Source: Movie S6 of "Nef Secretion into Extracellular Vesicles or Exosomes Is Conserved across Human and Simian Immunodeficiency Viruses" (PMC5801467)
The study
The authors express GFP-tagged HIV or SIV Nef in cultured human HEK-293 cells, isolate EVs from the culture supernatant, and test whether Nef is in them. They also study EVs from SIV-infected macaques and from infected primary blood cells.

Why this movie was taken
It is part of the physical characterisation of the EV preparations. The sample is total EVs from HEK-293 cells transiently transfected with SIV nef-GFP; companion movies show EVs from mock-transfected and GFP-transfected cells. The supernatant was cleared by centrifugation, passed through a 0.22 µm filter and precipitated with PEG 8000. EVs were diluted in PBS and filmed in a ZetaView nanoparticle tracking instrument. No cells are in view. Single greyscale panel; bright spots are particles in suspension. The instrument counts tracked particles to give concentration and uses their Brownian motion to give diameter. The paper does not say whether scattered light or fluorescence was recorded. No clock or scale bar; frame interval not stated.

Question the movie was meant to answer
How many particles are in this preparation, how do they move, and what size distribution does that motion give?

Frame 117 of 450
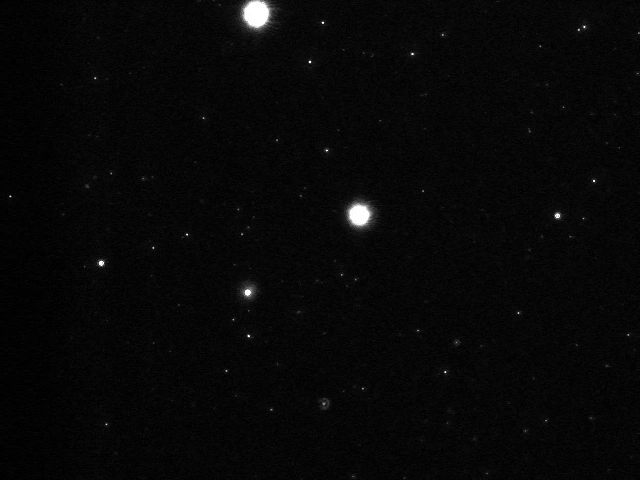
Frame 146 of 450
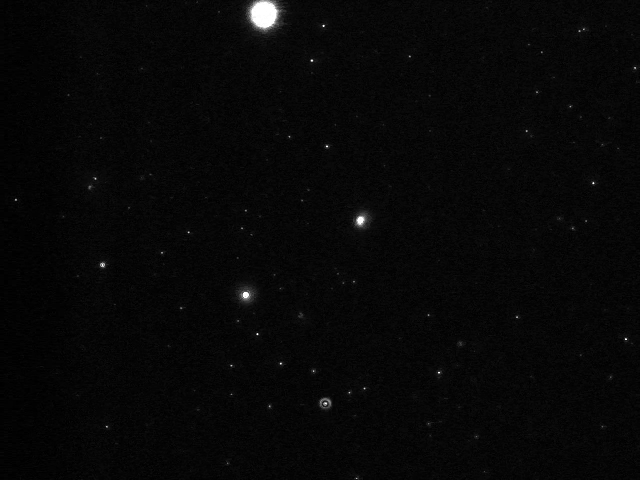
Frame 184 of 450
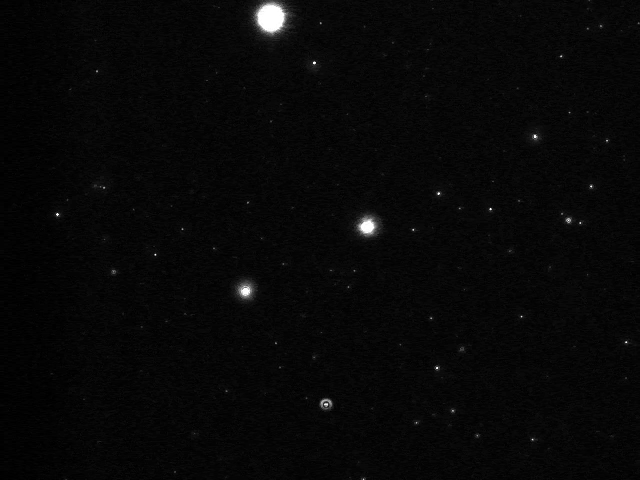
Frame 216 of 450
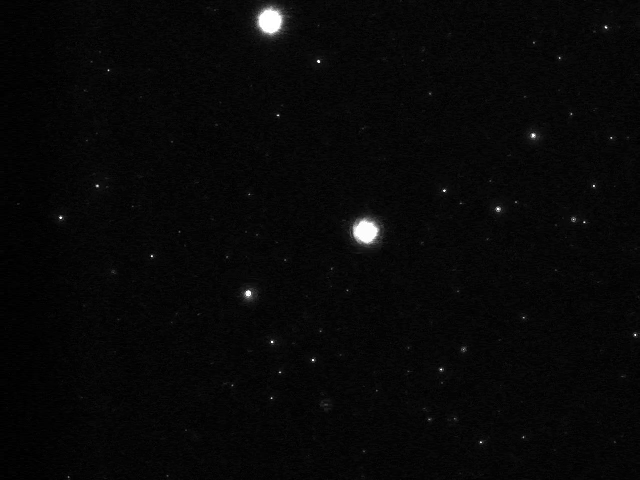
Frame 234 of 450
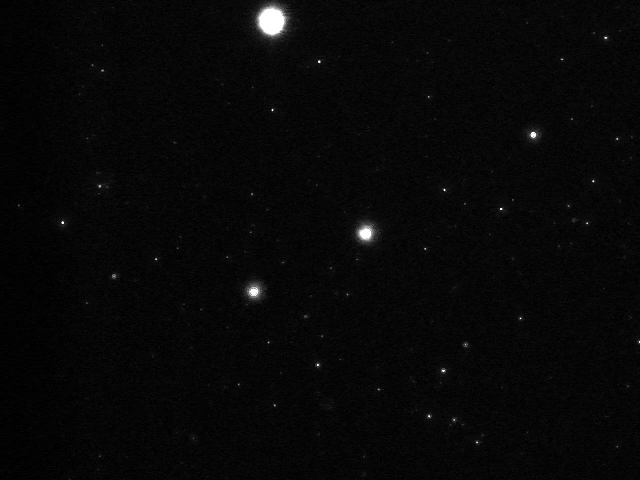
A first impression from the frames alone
A faint particle that hardly diffuses and does not follow the drift. Seen: read across the contact sheets, what appears to be one faint point stays within roughly 2% of the field's width for more than 300 recorded frames and across three pauses. It ends slightly against the common drift, while the large far-right body drifts past it to the right. Typical faint particles move 0.7-0.9% of the field's width in only 20-30 frames. Known: scattered light depends steeply on size and refractive index, whereas diffusion depends on hydrodynamic size. Inference: it may be a large, low-contrast vesicle (thin membrane, watery lumen), a particle held by residual polymer or protein, or one stuck to a surface. If it is a large hollow vesicle, brightness gating would misclass exactly the particle of most biological interest. The notes say brightness and mobility agree loosely but do not single out this extreme case.

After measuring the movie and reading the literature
A slow, fairly bright particle, moving ordinarily
The particle that seemed pinned in place is one fairly bright particle that wanders freely, on the slow side for its brightness, and its lag behind the general drift is within what chance gives among hundreds of particles.

Vesicles in suspension jostle at random, larger ones more slowly, while the whole fluid creeps. The first reader saw one faint point above the large far-right body that seemed neither to jostle nor to creep, and suggested a hollow vesicle, or one tethered or stuck.

First, what cannot be tested: these files have no scale, clock, calibrated brightness, detergent or flushing, so composition and tethering chemistry are out of reach.

The object is real. It is one of 266 particles tracked for 80 frames or more, found in all 360 frames from 91 to 450 and ending 2 px left and 6 px below its start. Identity across three of the four cuts is probable; at the frame-91 cut it jumps 7.6 px and is less certain.

It is not faint: it is brighter than over 90% of track-blocks. It does diffuse, over 24 px in x and 12 px in y, whereas stuck spots injected into the movie scatter by only 0.02-0.03 px. Its diffusion is at the 8th percentile overall and the 17th-30th among equally bright blocks. Counted by particle, 6 of 42 bright ones are at least as slow. That is the slow tail, not an exception to the brightness-mobility relation.

The drift claim is partly right. After frame 91 the particle lags in x: -0.5 px within blocks against 15.8 expected (P=0.044; 0.009-0.075 with other drift estimates). From frame 1 it moves 9.8 against 19.8 px (P=0.18; 0.046-0.25). My first whole-movie match relied on the jump at the cut and is withdrawn. A lag this size is still expected somewhere: 15 of 266 tracks have z of -1.5 or lower, against its -1.71, and the spread of z is 1.04, as free diffusion predicts.

More against my reading: the y range is small (P=0.10, jointly with x 0.05), and 2 of 5 blocks have flat long-lag displacement. A fixed 2 px trap still fails on x, where its 99th-percentile range is 12.8 px. A weak or moving restraint is not excluded.

Bright blocks this slow occur in 5 of 5 other movies, including both mock preparations, and 0 of 2,082 blocks in six movies are immobile. Nothing seen links the behaviour to Nef.

The paper plots ensemble sizes only. The nearest opened paper, PMC3760643, covers drift and polydispersity in EV tracking, leaving nothing new. Free diffusion of a largish EV or aggregate, roughly 250 nm by uncalibrated inference, is about 88% likely.

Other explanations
Stuck to a surface: about 1%. Injected stuck spots read rms 0.02-0.03 px and a 0.3 px trap ranges 2-3 px; this one ranges 24 x 12 px.
Tethered or softly restrained: about 5%. For: x lag, small y range, flat MSD in 2 of 5 blocks. Against: a fixed 2 px trap has median range 9.1 and 99th percentile 12.8 px per axis, so the x range does not fit. A softer or moving restraint is not excluded.
Large low-contrast hollow vesicle: about 3%. It needs mobility unusually low for brightness; 6 of 42 bright tracks are at least as slow as 0.126, so it is in the slow tail but not extreme. Brightness is uncalibrated.
Several particles passing one place: about 3%. Against: gap-free tracking in frames 91-450 and steady brightness until about frame 410. For: small neighbours are close around frames 361-362 and 436-450, brightness falls to 26-45 at the end, and identity over cuts is inferred.
Codec artefact: excluded as the cause; keyframe pulses every 15 frames but the spot is clear throughout.

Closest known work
Nearest: PMC3760643 (opened, passages): EV sizing by NTA, MSD to size, minimum track length, drift as a nuisance, large bright particles in polydisperse samples. Same: EVs spread in brightness and mobility while drifting. Differs: NanoSight; no single lagging particle. Left as new: nothing beyond one example.
PMC9119850 (opened, passages): iNTA measures size and refractive index per particle; liposomes fit a thin shell with water inside. This is the proper test of the hollow-vesicle idea and needs calibrated contrast, absent here.
PMC8478152 (opened, passages): short tracks add sampling error to NTA sizes, and drift is subtracted first. Same: both govern single-track readings here. Differs: depth convection.
PMC9835976 and PMC10366660: search abstracts only.

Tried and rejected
Fixed tether or sticking (ranges, simulated traps, injected spots). Low-contrast outlier. Identity swap. Keyframe artefact. My own first drift test, which counted the jump at the 91 cut as diffusion, was replaced by within-block displacement. Linear MSD fits gave D 0.069-0.181 between blocks; the simulated 5-95% span is 0.069-0.198, so this is sampling error. Some of the lowest-D tracks lie beside saturated discs and are likely edge detections (inference); removing the top-disc region cuts slow bright tracks from 11 of 56 to 6 of 42, so the earlier 24% for S6 was inflated. The first six-movie run returned nothing and was repeated with a higher threshold.

